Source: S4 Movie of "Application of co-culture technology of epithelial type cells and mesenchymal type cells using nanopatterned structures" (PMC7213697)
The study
The authors grow epithelial-type cells (keratinocytes, human pluripotent stem cells) and mesenchymal-type cells (fibroblasts) on flat dishes or dishes with a nanopore surface, and compare their growth, division and behaviour, alone and in co-culture.

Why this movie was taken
It is one of four live recordings of a single cell type on one surface; this one is keratinocytes alone on the nanopattern. The companion movies show keratinocytes on a flat dish and fibroblasts on each surface. The pores are 200 nm in diameter, 500 nm deep and 500 nm apart centre to centre. Dishes were gelatin-coated and seeded at 1 × 10^5 cells per 35 mm dish, in DMEM with 10% serum. Imaging was with a Lumascope 720 after the cells attached; the text gives 72 h of observation, but the exact span of this file and the frame interval are not stated. Single panel, greyscale-looking transmitted light, no fluorescent marker described, no printed clock or scale bar. The keratinocyte species or line is not stated.

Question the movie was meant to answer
How do keratinocytes behave over time on the nanopore surface, in growth, division and movement?

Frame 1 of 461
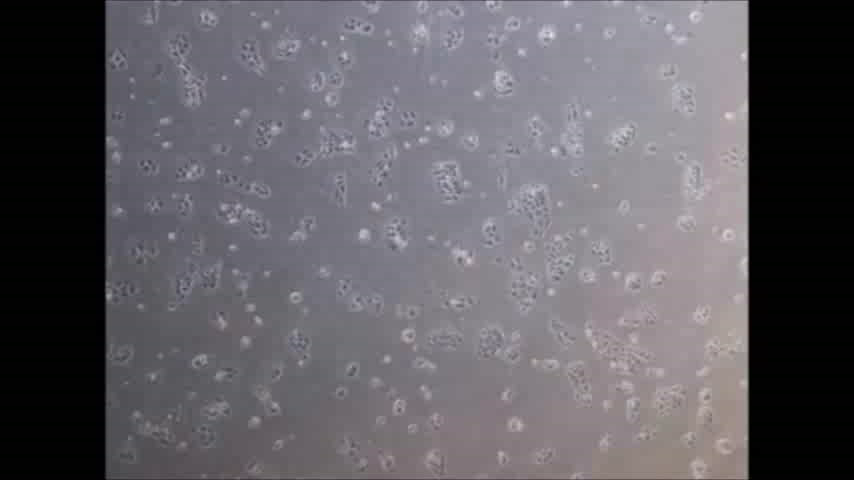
Keratinocytes are epithelial cells that hold the substrate through integrins and hold each other through E-cadherin junctions and desmosomes, so they normally grow as cohesive islands that widen by division and by crawling at their edges until they merge into a sheet. Here they sit on gelatin over 200 nm pores spaced 500 nm apart. The pores are far smaller than a cell but comparable to an adhesion site, so they leave less flat surface on which integrins can cluster. The experiment asks whether keratinocytes can still spread, move and divide on that footing; in neural stem cells, pores of this same size and spacing reduced focal adhesions and favoured cell–cell contact at low density (PMC5638797).

The culture is now attached but sparse. Many cells already belong to compact islands, from pairs to groups of perhaps twenty, with dark spots, probably nuclei or their nucleoli, packed close together and a bright rim where the island edge meets bare substrate. These islands could come from clumps seeded together, early aggregation or first divisions; one frame cannot say which. Between them, isolated round, phase-bright cells are probably weakly attached, dividing or dying, and the smallest bright specks are probably debris. Most of the surface remains open for growth.

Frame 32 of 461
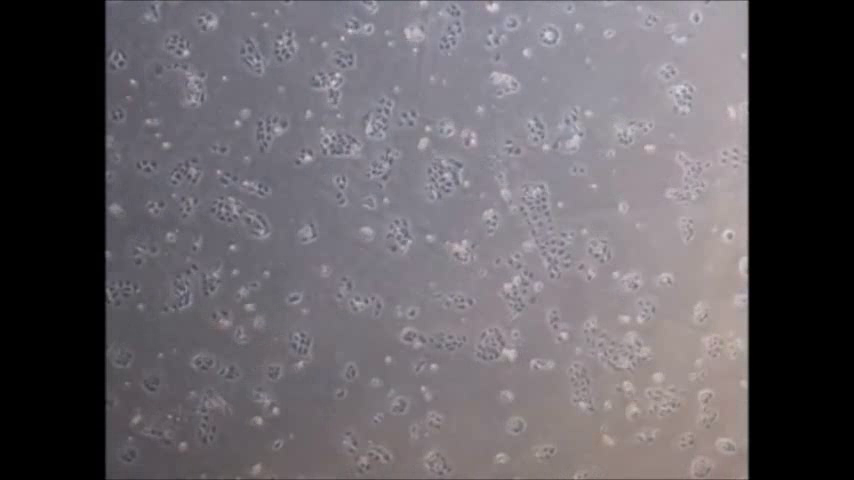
The keratinocyte islands are moving and remodelling as cohesive groups, so the nanopore surface gives enough grip for collective migration. Most clearly, two neighbouring islands made contact: a tail of the upper one reached the lower, and they became one long, narrow strand, while a third island beside them stayed separate. Fusion this complete suggests that cells meeting at the edges formed new cadherin junctions, while crawling cells at the ends probably pulled the strand out lengthwise. Junctions also seem to yield: near the upper left, an island joined by a thin neck came apart into two groups, with the neck's cells left on the lower one.

Many cells in the islands have also flattened, with dark nuclear spots more distinct. The small bright round bodies between islands remain about as numerous, and several have not moved, so most are probably poorly spread cells or debris rather than recruits that have already joined an island. Some islands appear to contain more cells, but individual divisions cannot be followed here, so fusion and spreading could explain much of that gain. Most of the substrate is still bare.

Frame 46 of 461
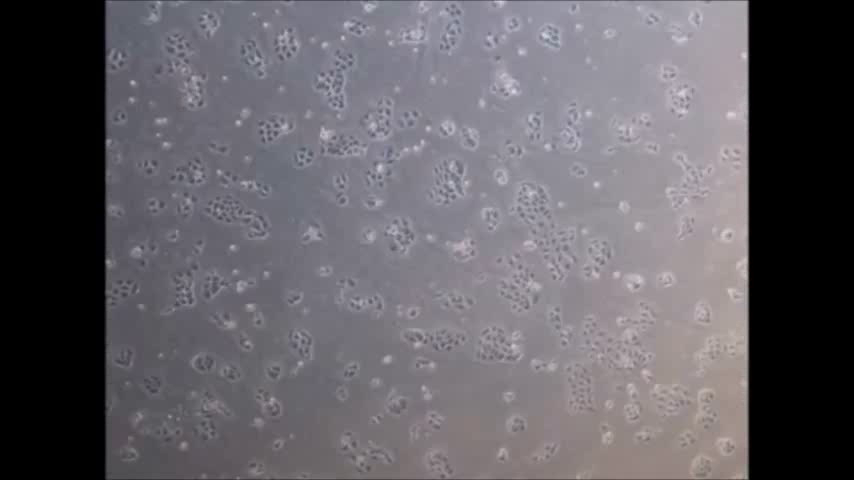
The keratinocyte islands keep growing mainly by joining up, and they change shape while they do it. Near the top, neighbouring groups that were loosely touching or separate have closed into one continuous island, and the two compact groups at the upper left are again linked by a chain of cells. This suggests that contacts break and re-form easily at this stage, probably as cadherin junctions turn over and actomyosin pulls on them.

The long strand stays joined, but its upper end has widened into a compact head, so tension and crowding are probably reshaping it. Other islands broaden, and one on the left has pushed out a thin tip at its corner, consistent with lamellipodial crawling. A round, bright cluster near the top has flattened enough to show dark nuclear spots, so attachment is still continuing. A small pair at the lower left has drawn apart. No division can be followed, and most of the substrate remains bare.

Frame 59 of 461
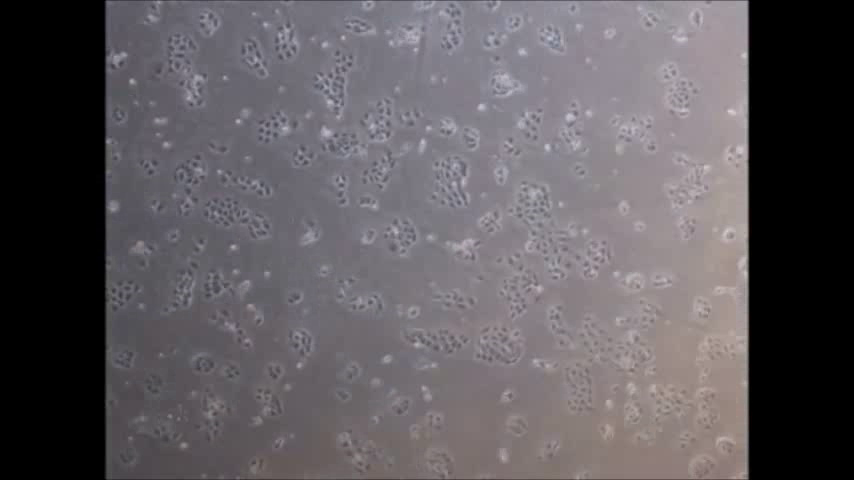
The islands are now drawing in their neighbours and filling their own gaps, so cohesion is shaping the colonies as much as crawling is. The island that had stayed beside the long strand is now almost within reach of it: a few cells on the strand's lower flank stretched sideways, and one nearly touches the island's edge, although most of the gap is still bare.

The strand's upper head remains compact above a narrower waist, which fits continuing tension along it.

Near the right edge, the branched island has pulled in or filled between its arms and become a broader patch. Just above and to its left, small satellite groups have come up against a loose cluster. In the lower middle, two abutting groups now form one tapered strand. Actomyosin contraction at the edges, together with spreading junctions, would explain this smoothing.

One round cell near the right has elongated, which could be spreading or division. Fusion and flattening still explain island growth better than any division I can follow.

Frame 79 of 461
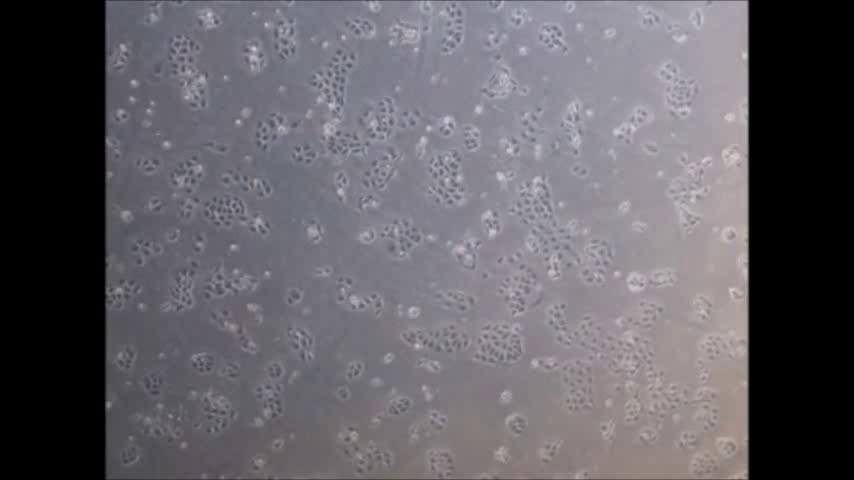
The keratinocyte islands are still gaining size mostly by linking up, and some contract strongly as they do so. Near the right edge, the small satellite below the branched island first sharpened into a triangle, then closed the gap and joined it, as expected if crawling cells make contact and then pull through new cadherin junctions. The loose cluster above and to its left drew its scattered cells into a short, compact rod, so actomyosin tension probably outweighed spreading there. Toward the lower right, cells now bridge the large island and the group beneath it.

The long strand has changed differently: its rounded head has tapered and its waist has filled, suggesting that cells rearranged along it. The island beside it has rounded up; a stretched strand cell reaches to its edge, but a gap remains and they have not fused. Bright, rounded cells along several islands could be dividing, dying or loosely attached; I cannot follow one through to two daughters.

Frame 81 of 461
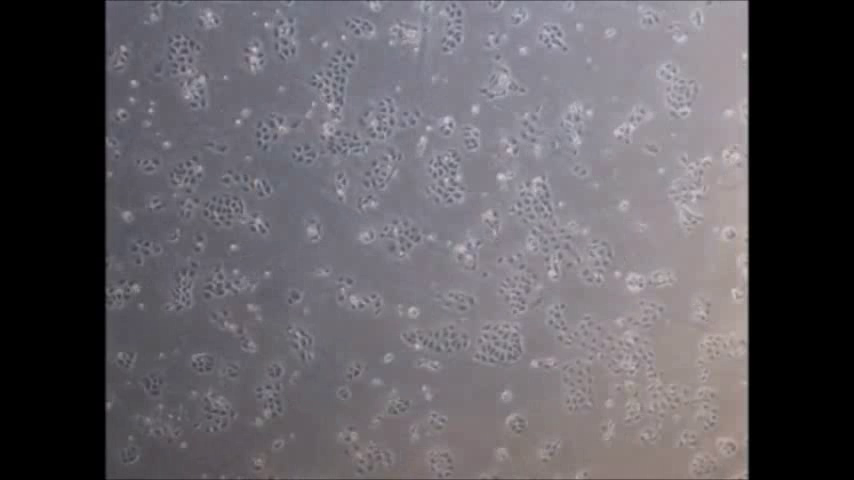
The keratinocyte islands hold their arrangement over this very short interval, with no new fusion, separation or division that I can follow. The triangular satellite stays against the branched island near the right edge, and the short rod of cells above and to its left keeps its shape. The gap between the long strand and the island beside it also remains. Contacts that last across these frames fit cadherin junctions holding while contractile tension is roughly balanced by adhesion to the gelatin-coated surface, though neither can be measured here.

The lack of change suggests that crawling and junction remodelling reshape islands gradually over many frames rather than in sudden jumps. A few isolated flat cells look fainter or thinner, but compression blurs their edges, so I would not read that as detachment or contraction.

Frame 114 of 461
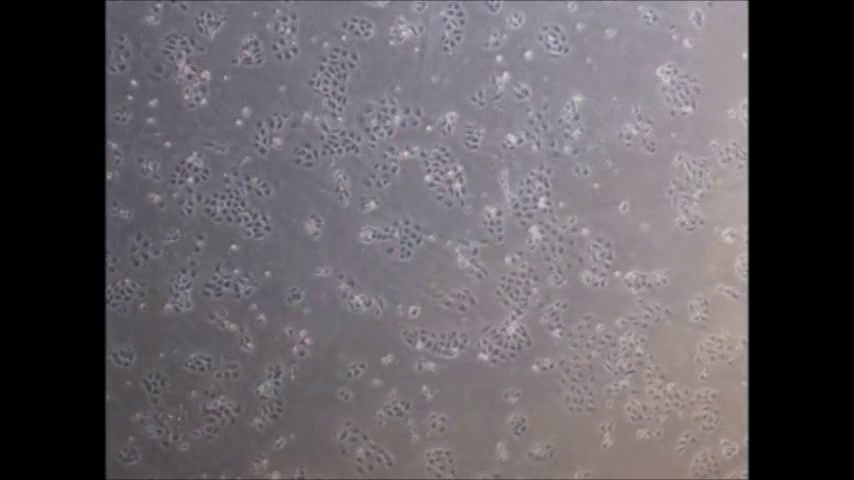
The keratinocyte islands are linking across wider gaps, and tension then travels through the new links. Above the centre, one island sent out a chain of cells that has crossed bare substrate and reached its larger neighbour. In the lower middle, the large rounded island and the one above it made contact through a narrow neck. The lower island has drawn up into a point toward the neck, as expected if new cadherin junctions couple actomyosin pull between the groups. On the left, three neighbouring groups have merged into one irregular island, and the touching pair near the upper right now forms one elongated patch.

Cohesion is not one-way: the triangular cluster near the top came apart into smaller groups, and the contracted rod at the right spread into a loose cluster, so its compaction was reversible.

Beside the long strand's upper end, a bright clump stretched into a thin process reaching its flank, consistent with attachment and crawling. In the bare lower-middle area, an isolated cell with no touching neighbour rounded up brightly, then flattened to show at least two dark nuclear spots. Division is the simplest explanation, although the split itself is not resolved. Bright rounded cells on the larger of the newly bridged islands could be mitotic, dying or loosely attached.

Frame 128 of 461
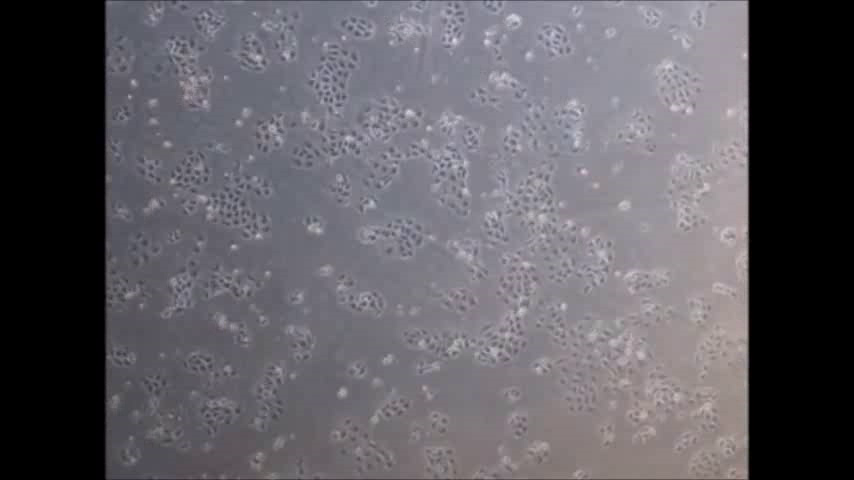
The keratinocyte islands are still bridging and rounding up, and late-settling clumps are still becoming epithelium. On the left, a bright, rounded clump flattened during this interval into a small island with distinct dark nuclear spots. Most of its cells were therefore probably alive and spreading through new integrin contacts, so brightness alone does not mean dying or dividing cells here.

In the lower middle, the elongated island has come up against the larger one beside it, and the pointed top that reached toward the neck has broadened into a curved band of cells. The narrow neck therefore probably served as a path for cells to rearrange along, as well as a line of tension. Above the centre, the chain of cells that bridged two islands has filled in, and the pair now forms an arch over bare substrate.

Near the lower left, a ragged group has drawn in its outlying cells and become compact, as expected if cadherin-linked actomyosin tension smooths its edge. No division can be followed, and much substrate remains bare.

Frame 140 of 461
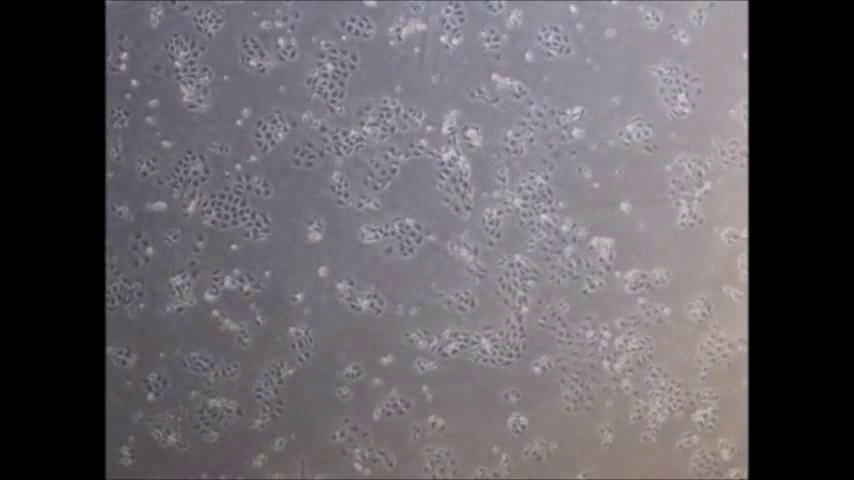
The keratinocyte islands are turning narrow contacts into broad ones, which suggests junctions that begin between a few cells then recruit neighbours. In the lower middle, the elongated island has closed against the larger one, and the neck above has filled with cells. The three groups now form one continuous L-shaped band, strengthening the idea that cells rearrange along such necks. Toward the lower left, two elongated groups have reached end to end, although a sealed junction cannot be confirmed.

Near the arch, a bright clump has drawn out into a stalk joined to the top of its right leg, while the small group beside it rounded into a brighter knot. At the top, a ragged group smoothed into a compact, flat island with distinct nuclear spots.

The right flank of the central cluster gradually became a bright, angular patch. Its cells are probably thickening by contraction, piling up or partly lifting off; mitosis alone would more likely give separate round cells. No division can be followed.

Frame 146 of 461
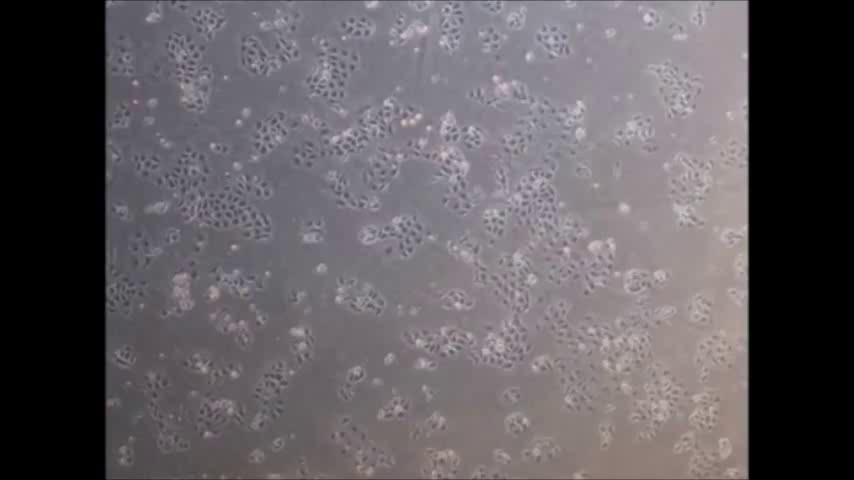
The keratinocytes keep switching between flat, well-attached and thick, contracted states, and this interval shows the thick state can reverse. The bright, angular patch on the central cluster's right flank has shrunk to a few rounded cells, with flat cells and distinct nuclear spots below them. Contraction or partial lifting followed by re-spreading fits this better than death of the whole patch. The knot beside the arch has also flattened, while a group at the left drew up gradually into a brighter, blockier mass.

Fusion continues in places. Near the top left, two neighbouring islands have joined into a V, and the merged island on the left now shows flat cells where a bright seam lay and has linked to a smaller group beside it.

Other junctions yield. The L-shaped band is coming apart at its elbow: the elongated arm has rounded off its end and drawn back from the corner, leaving a narrow gap across most of the former contact. The neck has also narrowed, and bright, rounded cells have gathered at the corner, so the broad junction was not a settled state and contraction probably pulled it open. These cells could be mitotic, but no pair of daughters can be followed.

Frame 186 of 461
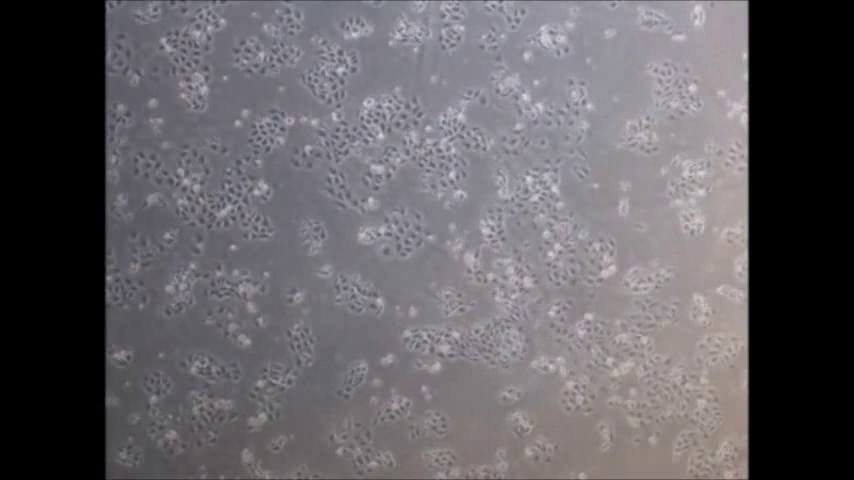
The keratinocyte islands are now merging into larger epithelial patches, while thick, rounded groups flatten and supply cells. In the upper centre, the bright clump gradually spread into cells with distinct nuclear spots, then joined the groups on both sides. This fits integrin spreading followed by new cadherin junctions. Groups toward the lower right also now form a nearly continuous, gap-riddled network.

The L-shaped band shows that a broken junction can be remade. Its elongated arm first separated from the corner across a clear bare gap, then cells spread back and closed it around frame 170, and the packing across the former gap is now continuous. Its neck meanwhile gathered bright, contracted-looking cells, then partly re-spread, supporting reversible tension.

Just left of centre, an island grew broader and rounder without fusing with another large island, and appears to contain more nuclear spots. It drew in some of its attached stalk, and flattening may reveal hidden cells, but proliferation becomes a stronger explanation for growth here, although no division can be followed. In the central cluster, a small neighbouring island linked to its upper part, leaving a bare gap between them. Rounded cells on the left island could be mitotic, dying or extruded.

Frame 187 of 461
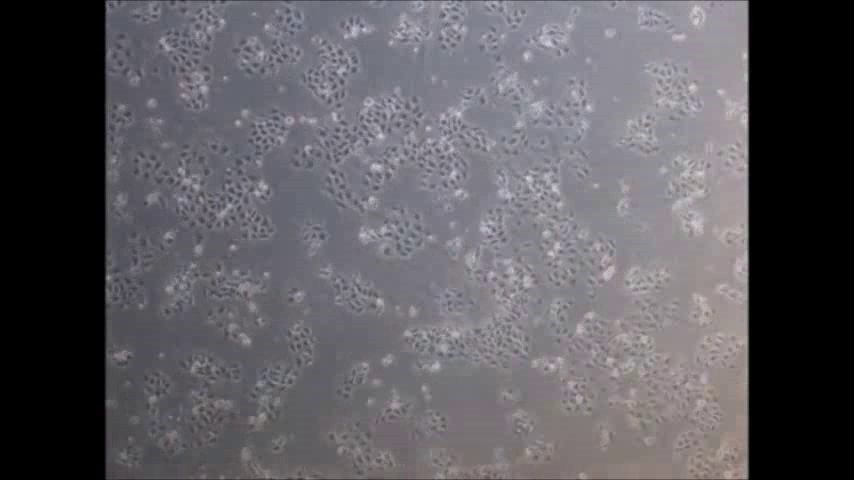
The keratinocyte islands keep the same arrangement over this single frame step, with no fusion, separation or division that I can follow. The gap-riddled network toward the lower right still has its links and bare gaps, the enlarged island just left of centre keeps its outline, and the L-shaped band remains continuous. Contacts that persist this way fit cadherin junctions and substrate adhesion holding against contractile tension from one frame to the next, while growth and merging build up over many frames.

Bright cells at the edge of the island right of centre stay in place, so they remain attached, but one step cannot tell mitotic rounding from death or extrusion. A small isolated group to their upper right looks more bent and compact, possibly a brief contraction. Heavier compression in this frame blurs faint flat cells, so their fading should not be read as thinning or detachment.

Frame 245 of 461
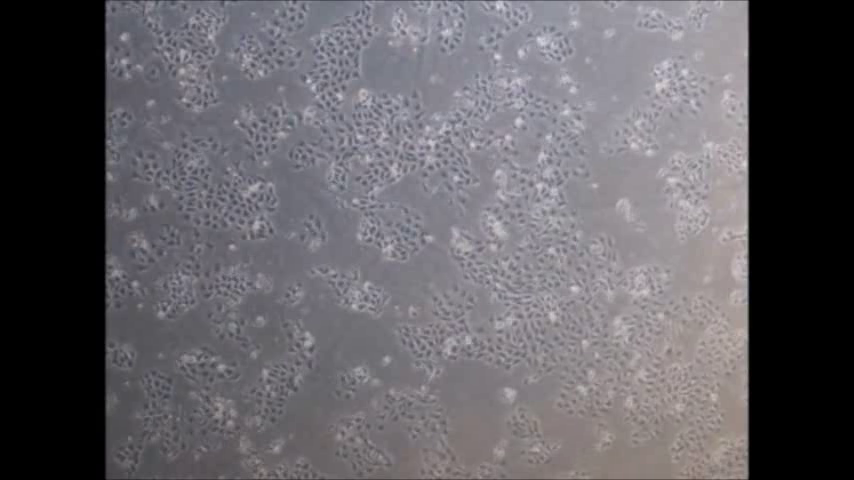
The keratinocytes are passing from separate islands to a connected, still gappy epithelial sheet. In the upper centre, the central cluster has joined the island above it and filled in toward the arch on its right, while the groups right of centre have merged with the lower-right network and the L-shaped band. Where these fronts met, some cells lie elongated side by side, probably squeezed or stretched as crawling groups collided and coupled through cadherin junctions.

The broad island just left of centre first drew into a hooked, brighter shape, then re-spread, and a thin chain of cells now links its top to the central cluster. Its contraction was therefore reversible, and its earlier growth was not steady.

The left island has closed gaps and lost much of its bright, thick material. Countable dark nuclear spots have risen by about 30% across the field, more than the covered area, and fusion alone cannot add cells. The small isolated island in the lower middle, which began as one rounded cell, reached at least four nuclear spots around frame 230 without any neighbour joining it, before it contracted again. Proliferation therefore probably contributes, though flattening also reveals hidden nuclei and no single division can be followed.

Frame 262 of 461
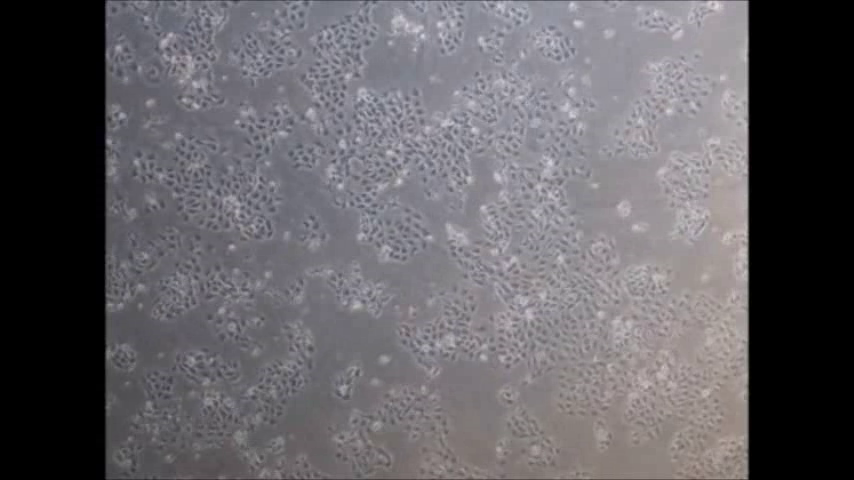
The keratinocytes are strengthening the sheet by widening weak links, while small unmerged groups still swing between spreading and contraction. Left of centre, the thin chain joining the broad island to the central cluster gradually became a neck several cells wide, again suggesting that a first contact recruits neighbours through new cadherin junctions. The island itself lost some of its bright lower margin and its cells now look flatter, with well-spaced nuclear spots, so spreading rather than division probably explains its appearance.

To its right, two thick clumps at the sheet's edge partly flattened, and one drew out into a point facing the bare gap, as crawling or edge tension would produce. At the upper right, a bright group also spread.

Elsewhere contraction won: a small group near the top gradually became a bright knot, and an isolated one in the lower middle shrank and rounded. Having few neighbours may leave such groups less braced against their own actomyosin pull, but partial detachment or death is also possible. No division can be followed.

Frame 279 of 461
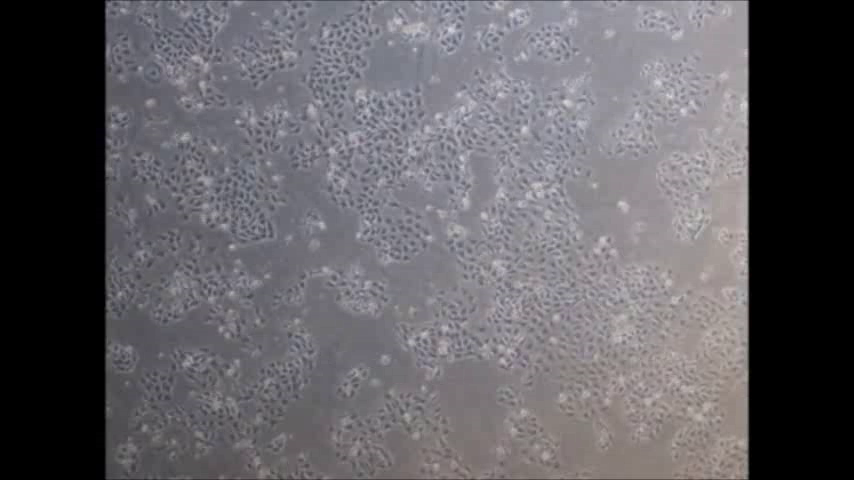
The keratinocytes are sealing gaps inside the sheet, so separate groups increasingly behave as one epithelium. Right of centre, the rounded group beside the main sheet has lost the bare gap that separated it, and the seams where earlier fronts collided now look more evenly packed. Spreading cells probably widened their cadherin contacts and then exchanged neighbours, relaxing the elongated shapes.

Around the central bare gap, the arch's right leg extended downward while the pointed clump opposite reached toward it, broke into smaller pieces and left a bright, rounded knot. Its reach was therefore not a stable bridge, and some of its cells may be poorly attached or dying.

On the left, the large island lost its bright, thick patch and pulled out a flat, pointed lower corner. An isolated lower-middle group re-spread into an elongated patch, making death of the whole group unlikely, but a small group beside the left island contracted into a knot.

In the bare area below the sheet, the small island that began as one rounded cell has flattened again and now shows about six nuclear spots, still with no visible merger. That is the best evidence here that keratinocytes divide on the pores, although no single division was caught.

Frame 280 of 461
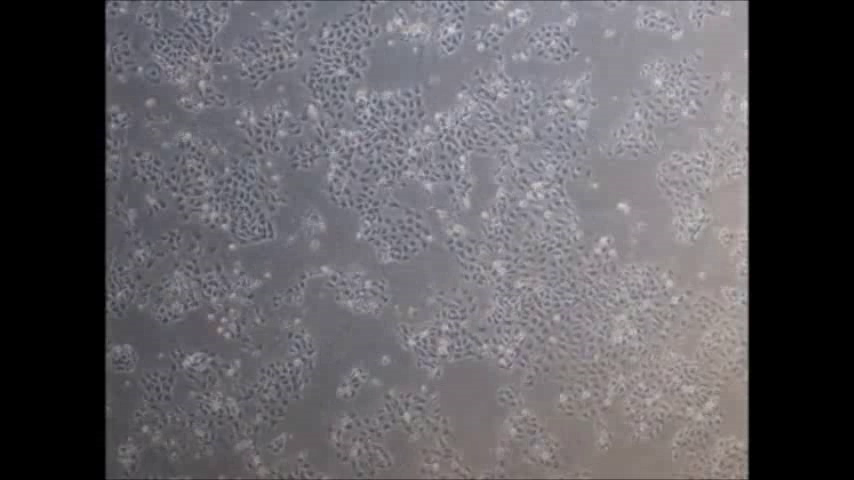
The keratinocyte sheet and its neighbouring islands keep their arrangement over this single frame step, with no fusion, separation or division that I can follow. On the right, the sheet's margin and the separate islands facing it still enclose the same bare gap, so neither front advanced measurably. This fits crawling and junction remodelling that act over many frames, while existing cadherin contacts and substrate adhesion hold from one frame to the next.

The cluster of bright, rounded cells at the sheet's edge stays put, as does the bright pair in the gap, so these cells are probably still at least loosely attached. The pair could be daughters of a division, but it looks the same in both frames, and two dying or loosely attached cells would look alike. The contracted knot beside the left island looks fainter, but heavier compression softens detail here, so I would not call that re-spreading.

